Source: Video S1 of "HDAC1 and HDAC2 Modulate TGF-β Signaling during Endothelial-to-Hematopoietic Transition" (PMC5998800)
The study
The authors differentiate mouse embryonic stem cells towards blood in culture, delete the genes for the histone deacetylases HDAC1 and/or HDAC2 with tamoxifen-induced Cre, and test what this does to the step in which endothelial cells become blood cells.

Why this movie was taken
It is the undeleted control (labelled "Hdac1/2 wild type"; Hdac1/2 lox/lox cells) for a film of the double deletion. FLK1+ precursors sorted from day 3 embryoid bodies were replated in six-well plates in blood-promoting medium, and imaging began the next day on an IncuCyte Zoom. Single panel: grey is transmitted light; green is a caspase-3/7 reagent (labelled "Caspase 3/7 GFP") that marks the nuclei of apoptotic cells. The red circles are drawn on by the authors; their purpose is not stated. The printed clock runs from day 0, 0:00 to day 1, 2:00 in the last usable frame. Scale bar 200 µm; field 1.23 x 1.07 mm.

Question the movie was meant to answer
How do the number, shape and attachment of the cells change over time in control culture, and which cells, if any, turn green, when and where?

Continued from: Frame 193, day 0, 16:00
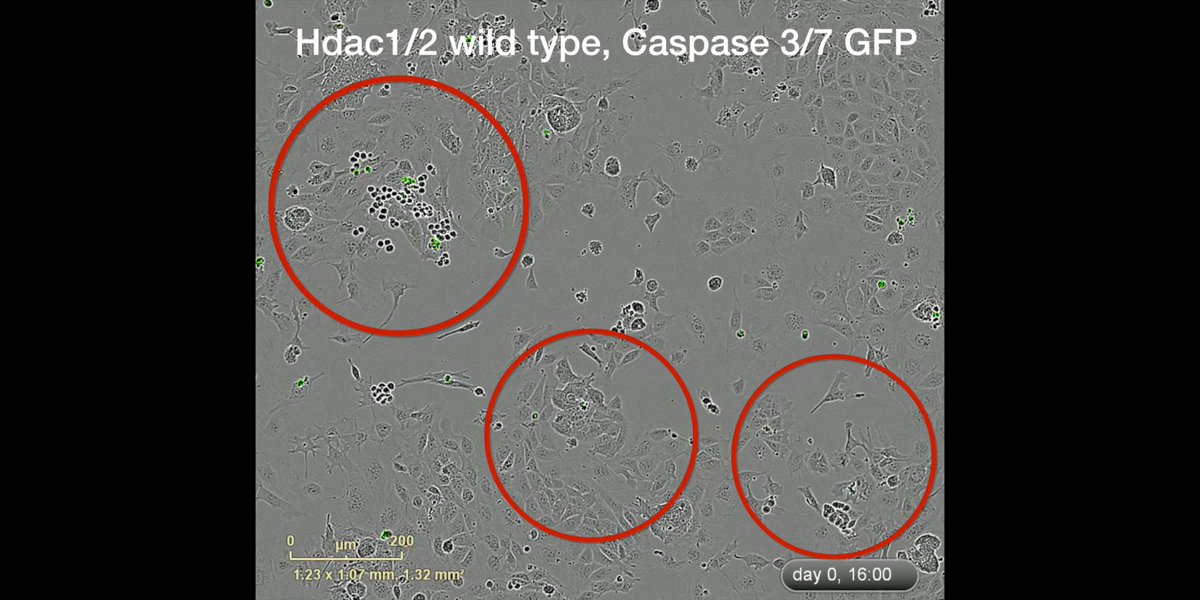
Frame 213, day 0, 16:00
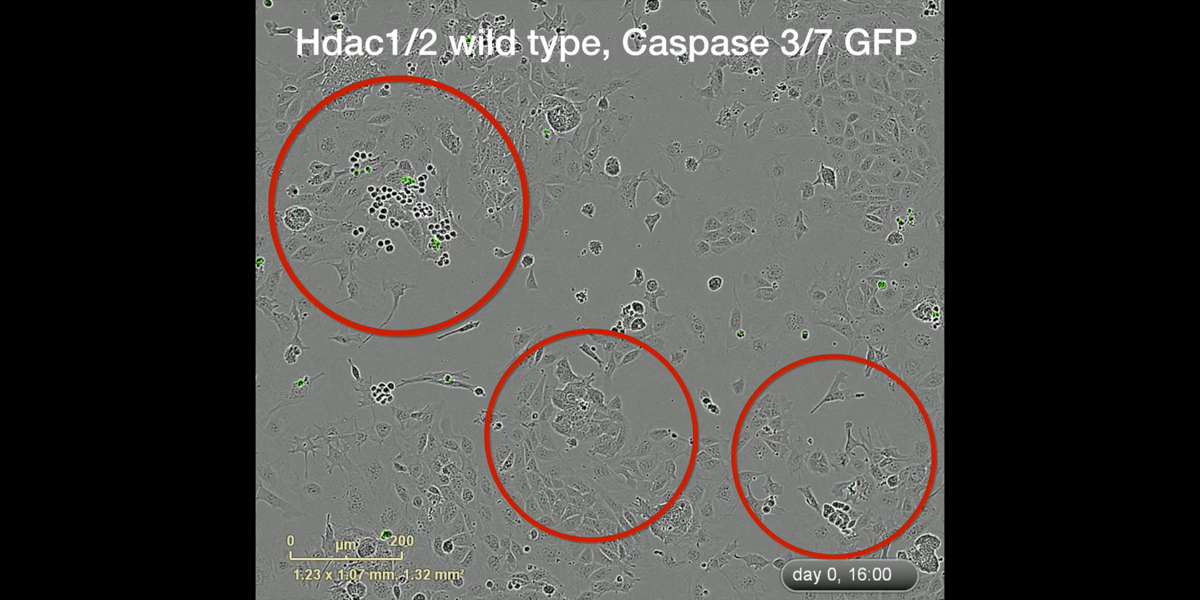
No biological time has passed: the clock still reads day 0, 16:00, and every cell keeps its outline, position and caspase state. The stillness says nothing about whether the second group, in the lower-right circle, has paused in its rounding.

The held time point does allow the two groups to be compared. The lower-right cells are oval, pressed against one another and still bordered by an elongated attached cell, whereas most upper-left cells are small, separate spheres. That fits a later start to the same transition, with cell contacts not yet loosened, but without blood or endothelial markers the lower-right cells could be another cell type contracting together. A ragged adherent cell just above them carries a faint caspase signal while the plump cells themselves remain negative, so apoptosis is nearby but does not explain their rounding. Later separation into smooth, uniform spheres would support blood emergence; fragmentation with caspase signal would argue against it.

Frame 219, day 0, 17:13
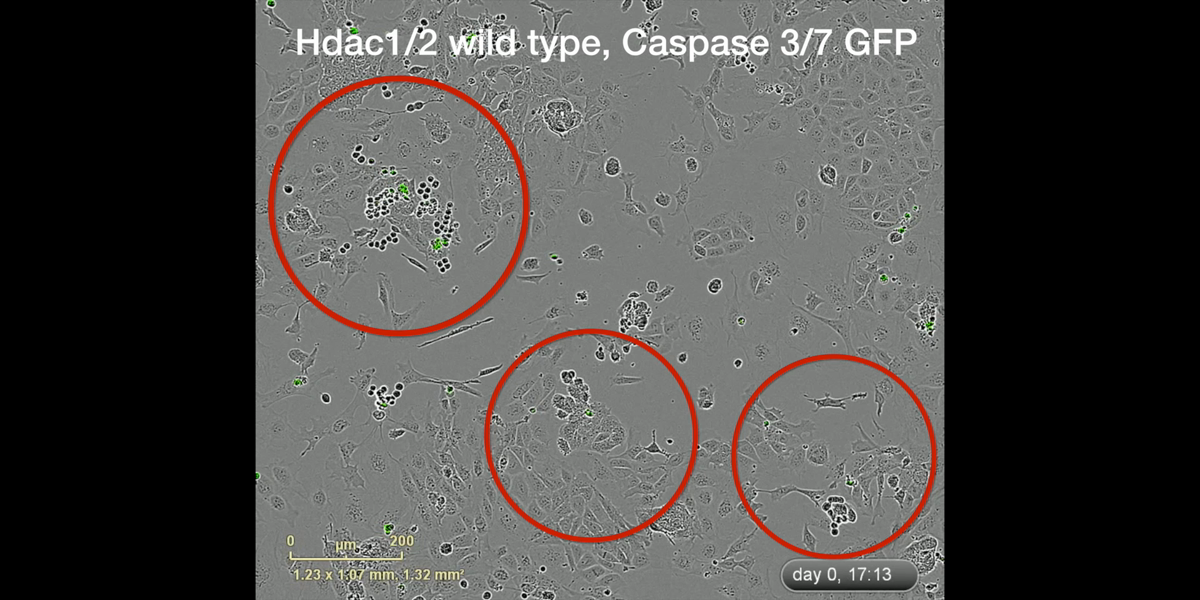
A third site, the lower-middle colony, now begins rounding. Within little over an hour by the clock, flat cells on its upper side give way to about a dozen plump, refractile cells, while the cobblestone part below stays attached. Loss of flat cells in the same place favours conversion of attached cells over settling of drifting ones. These cells are larger than the upper-left spheres and mostly caspase-negative, with one positive spot at their border, so early blood emergence is likely but unproven.

The lower-right clump also advances: some oval cells become more spherical, and a few small round cells protrude from its lower edge, without spreading caspase signal.

The upper-left group changes little in number, at perhaps 70. Short rows of round cells lengthen at its lower edge, and flat cells persist beneath. Its left cluster splits: the negative cells stay near their old place, while the caspase-positive ones now lie about 45 µm off, closer to the main group, so dying cells can be loose enough to move. The travelling cluster loosens again and now includes a positive cell, so death occasionally follows emergence.

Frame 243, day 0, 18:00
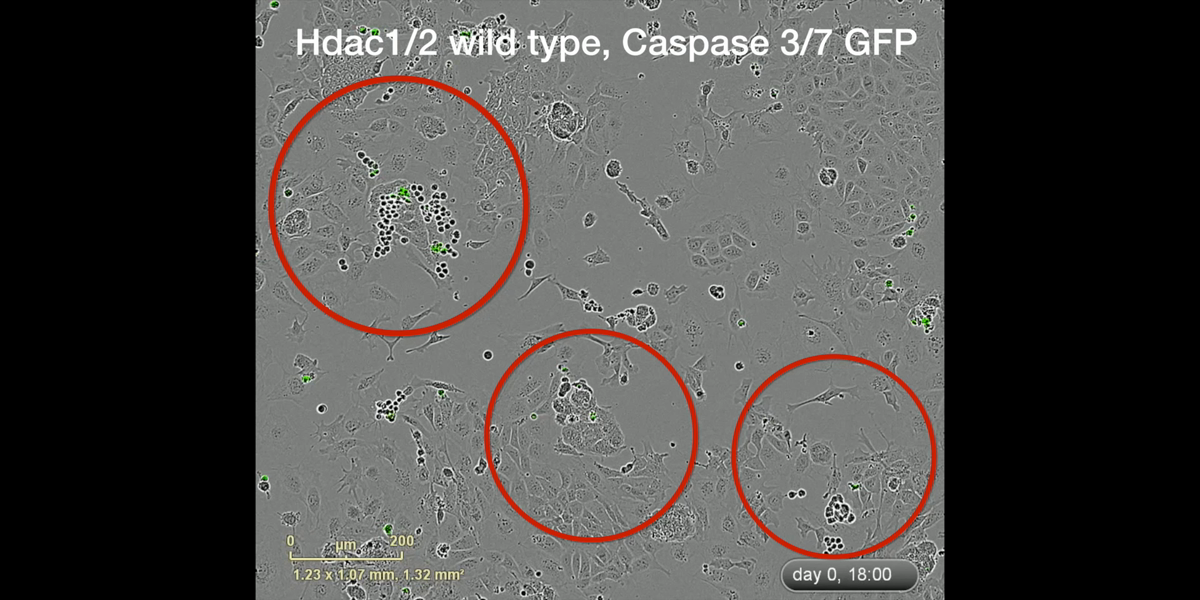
The second site, in the lower-right circle, now appears to be shedding separate round cells. Below its clump of eight to ten plump cells, where only a couple of small ones protruded, lie about seven smaller, uniform, caspase-negative spheres, and a short row of three lies to the left. This is the separation I said would support blood emergence, although lineage remains unmarked. Only about 47 minutes have passed, too little for the protruding pair to have divided into seven, and the parent clump does not shrink clearly. Release of cells hidden in or under the clump, or drift from just below the circle where the printed clock hides the dish, could therefore explain them.

The upper-left group, at perhaps 75, gathers into two bands along the edges of its flat cells, as its lower rows join the left band. Those flat cells persist, still arguing against wholesale conversion. Its outlying left cells again include caspase-positive ones, so the split I described did not last. The two established caspase spots persist.

The lower-middle colony compacts without clearly shedding spheres, and a positive cell now lies at its upper tip, so blood emergence there remains less certain.

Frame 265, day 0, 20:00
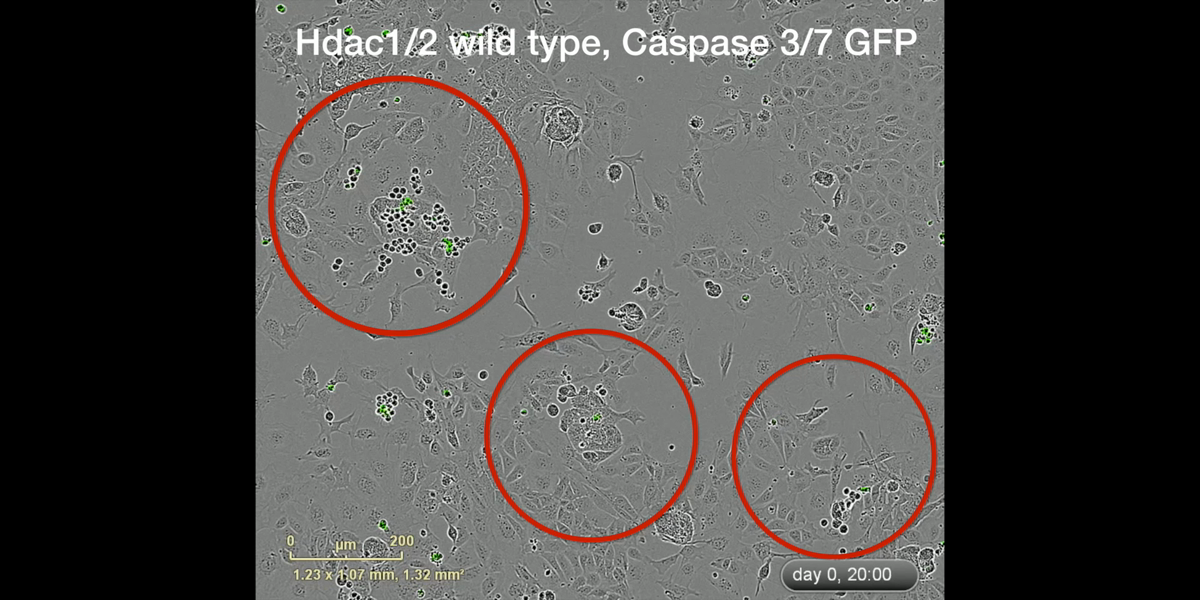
The round cells are regrouping faster than they are multiplying. In the upper-left group the two bands break up into several tight clusters, with a row of about five trailing off below, and I count perhaps 80. The cells thus still cling to one another while shifting readily over flat cells that remain in place. Both caspase spots persist, and several cells of the travelling cluster, again a rosette, are now positive, so some death continues after emergence; most round cells stay negative.

In the lower-right circle, the seven spheres below the clump and the row of three beside it are no longer in place. The clump has thinned, and a chain of small round cells now extends from its upper side, near a caspase spot. Loose attachment and relocation fit, but some cells may have left or lie under the printed clock, at whose edge one round cell is visible.

The lower-middle colony has fewer plump cells and a smoother, spread mass, with one oversized sphere beside it. Its rounding was probably partly reversible, weakening my suggestion of blood emergence there.

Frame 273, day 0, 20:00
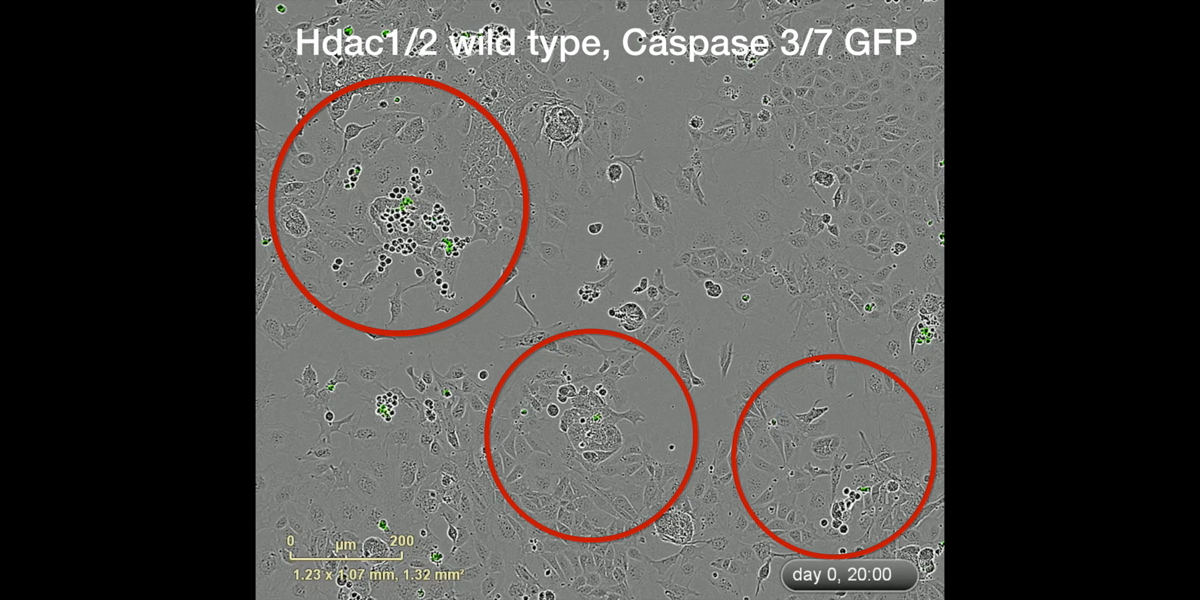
No biological time has passed: the clock still reads day 0, 20:00, and every cell keeps its outline, position and caspase state. The stillness therefore says nothing about whether the regrouped round cells have settled or stopped dividing.

The held time point does sharpen the comparison between sites. The upper-left cells are uniform spheres roughly 10-12 µm across, clustered mostly over or along flat cells, as expected of emerging blood cells that still hold to one another and to their neighbours. Beside the lower-middle colony, the oversized sphere is about twice as wide and the other rounded cells vary in size, so they could be cells rounding for division or contracting rather than emerging blood. Within the upper-left group, caspase signal is concentrated in the two known spots and the outlying left cells, with faint specks in the right-hand cluster; most round cells remain negative, so death is local rather than general.

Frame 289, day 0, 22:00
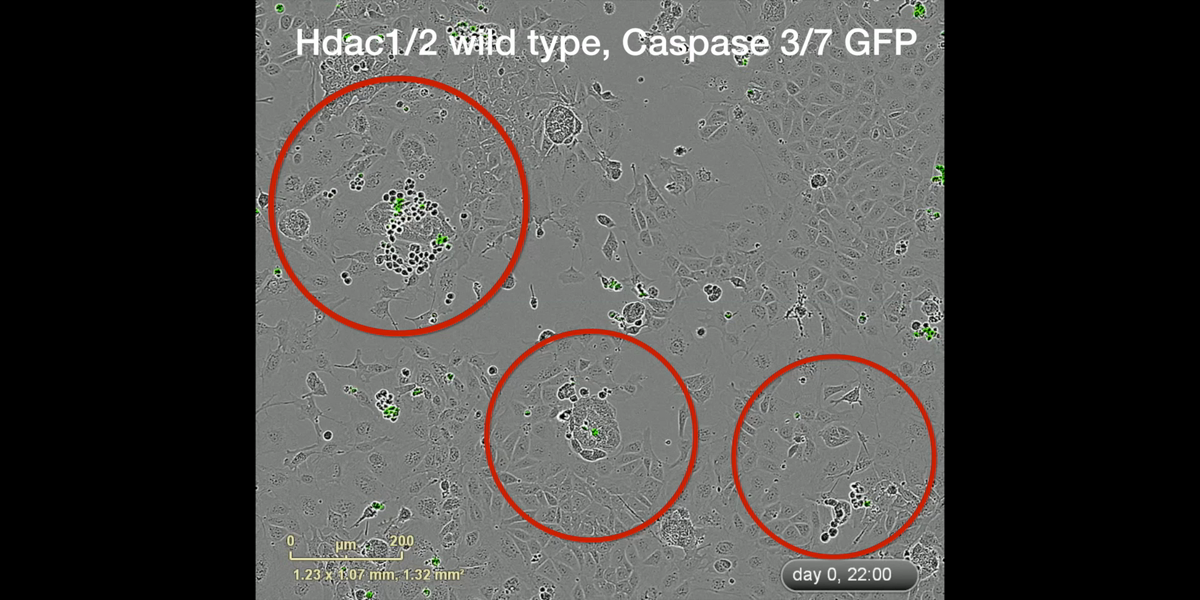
The upper-left round cells draw together again while remaining attached to the flat cells. The separate clusters merge into a curved band around a flat patch, and the outlying row below is reduced to a pair and a small body. I count roughly 80 to 85, so this is mostly regrouping, probably by cells crawling or being carried on the flat layer, with little net gain. Emergence here has not yet meant wholesale release, and flat cells remain visible inside the band.

Death now rises across the culture: caspase-positive area grows by about two thirds in two hours, mainly in outlying groups. The travelling cluster stretches, with caspase signal now strong across its lower half while its upper cells remain negative. A previously negative clump above the lower-middle circle is replaced nearby by a fragmented, positive one, probably the same cells. The two spots in the main group persist, and a small third one appears among round cells of its upper edge.

The lower-middle colony becomes smoother and loses its oversized sphere, leaving an irregular body at its edge, so blood release there stays unsupported. The lower-right clump keeps small spheres above and below it.

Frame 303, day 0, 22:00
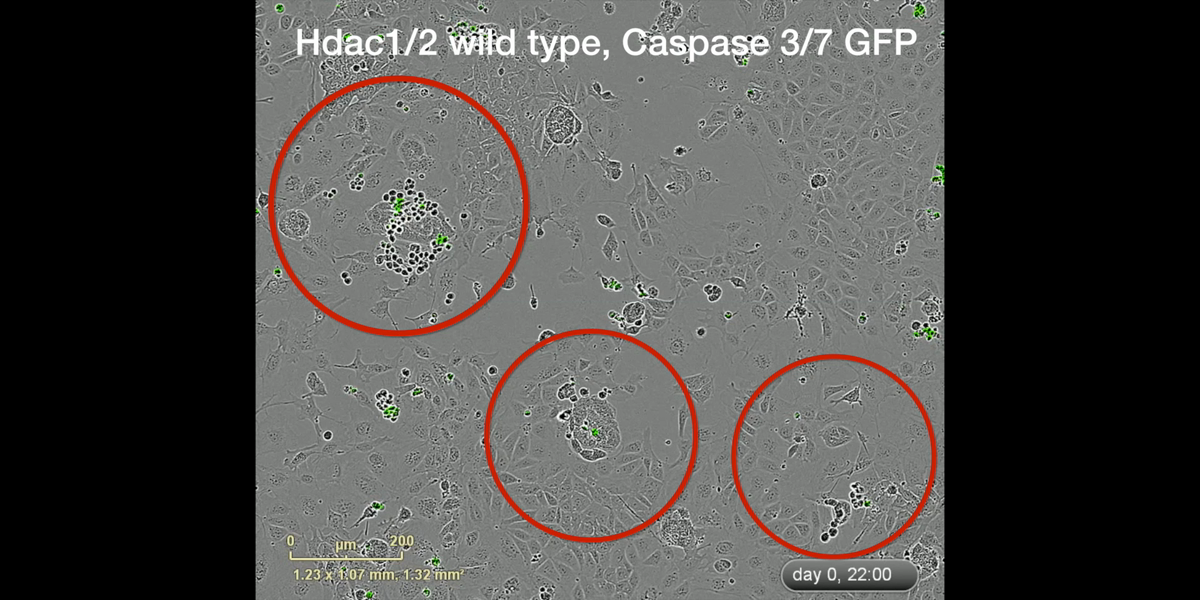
No biological time has passed: the clock still reads day 0, 22:00, and every cell keeps its outline, position and caspase state. The stillness therefore says nothing about whether the merged upper-left band has stabilised or the round cells have stopped dividing.

The held time point does show where death sits relative to the possible supporting cells. The flat patch enclosed by the band stays spread and almost free of caspase signal, and the two strong spots lie at its edges among round cells, so loss of the underlying layer does not explain the rounding. The lower-middle colony, by contrast, carries a positive spot near its centre, with smooth and irregular rounded bodies along its upper edge. Some of these could be dying or extruded cells, although most are still negative, so blood emergence remains unproven there.

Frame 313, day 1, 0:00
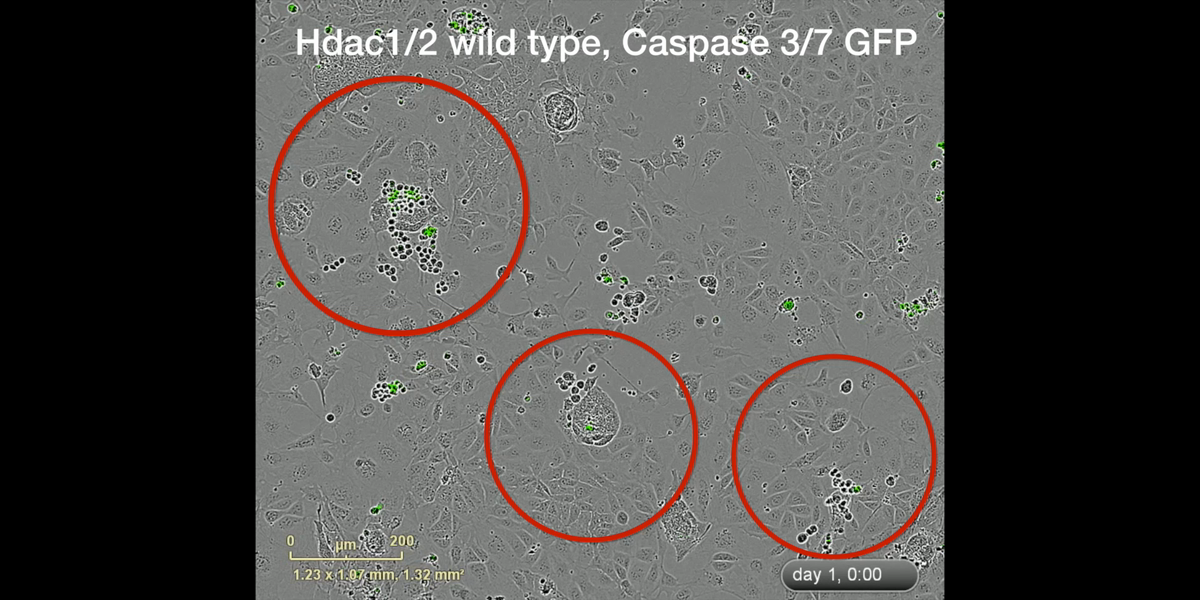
The upper-left round cells are spreading out again and probably still dividing at the margins. The lower half of their band opens into separate clusters, showing that last interval's gathering was loose and reversible. The two outlying pairs are replaced nearby by a cluster of four and a row of about four, most simply their daughters, although cells from the band could have joined. I count roughly 85 to 90, and flat cells remain beneath the upper part.

Caspase activity now extends across more of the group's upper edge, with two knots of similar size where one had dominated; the lower clusters stay almost entirely negative. Across the field the total signal hardly changes, so this is a local advance. The travelling cluster remains a partly positive rosette.

The lower-middle colony contracts into a smooth-edged mass, and about eight rounded, mostly negative cells gather at its upper side. They are more distinct than before, so emergence is again plausible there, but their uneven size leaves it unproven. In the lower-right circle, small round cells string out beside a caspase-positive one.

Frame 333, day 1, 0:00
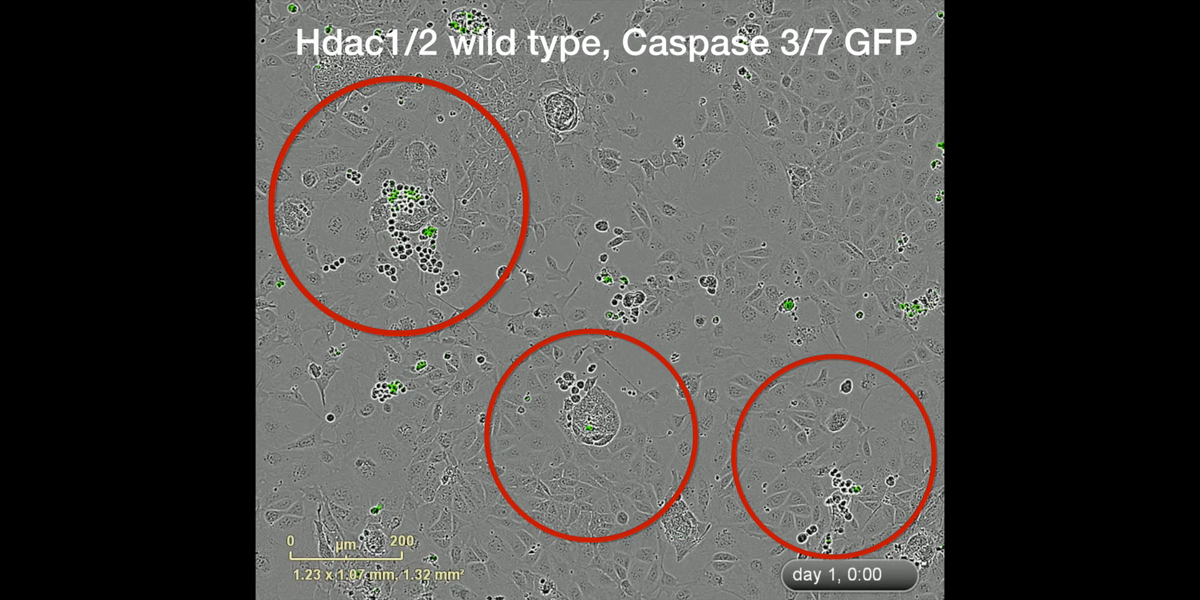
No biological time has passed: the clock still reads day 1, 0:00, and every cell keeps its outline, position and caspase state. The stillness therefore says nothing about whether the round cells have stopped dividing, or whether death at the upper edge of the upper-left group has stopped spreading.

The held time point does show how uneven death is among cells of similar appearance. In the travelling cluster, caspase signal occupies one side while the touching cells on the other remain smooth and negative, so dying and apparently intact cells share the same detached cluster. Detachment alone therefore does not commit these cells to apoptosis, at least by this time. In the main group, positive cells crowd the upper edge over the flat patch, where dying flat cells beneath could contribute. In the lower-middle colony, the positive spot lies inside the compact mass, apart from the mostly negative rounded cells at its upper side, so apoptosis does not readily explain their rounding.

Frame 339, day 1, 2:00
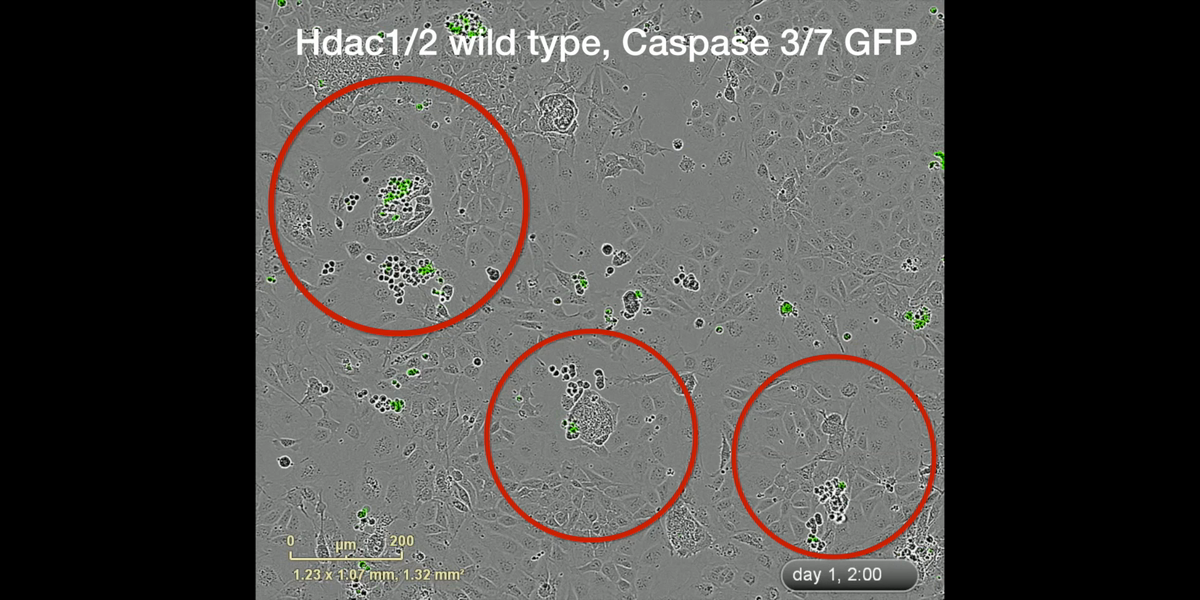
The upper-left group separates into two, showing that its round cells hold to one another more firmly than to the flat cells. About 40 gather into a raft on the lower side, while the rest stay over the flat patch, whose cells thicken and pull in to a sharp border. The total remains roughly 85 to 90, so this is mainly movement.

The caspase-positive knot probably shifts about 70 µm with the raft, which favours dying round cells or bodies stuck to them over dying adherent cells beneath. Signal also strengthens over the patch, although most raft cells stay negative. The travelling cluster stretches into a chain, positive only at one end. Elsewhere the flat layer, which began as islands over roughly half the dish, now covers nearly all of it and is almost free of signal.

Around the lower-middle colony, about a dozen rounded cells become more separate and uniform, strengthening possible blood emergence. A positive knot now sits at the colony's edge, so death there is no longer clearly apart from rounding. The lower-right string regathers into a compact, mostly negative cluster, but a smaller group below it carries a positive knot.

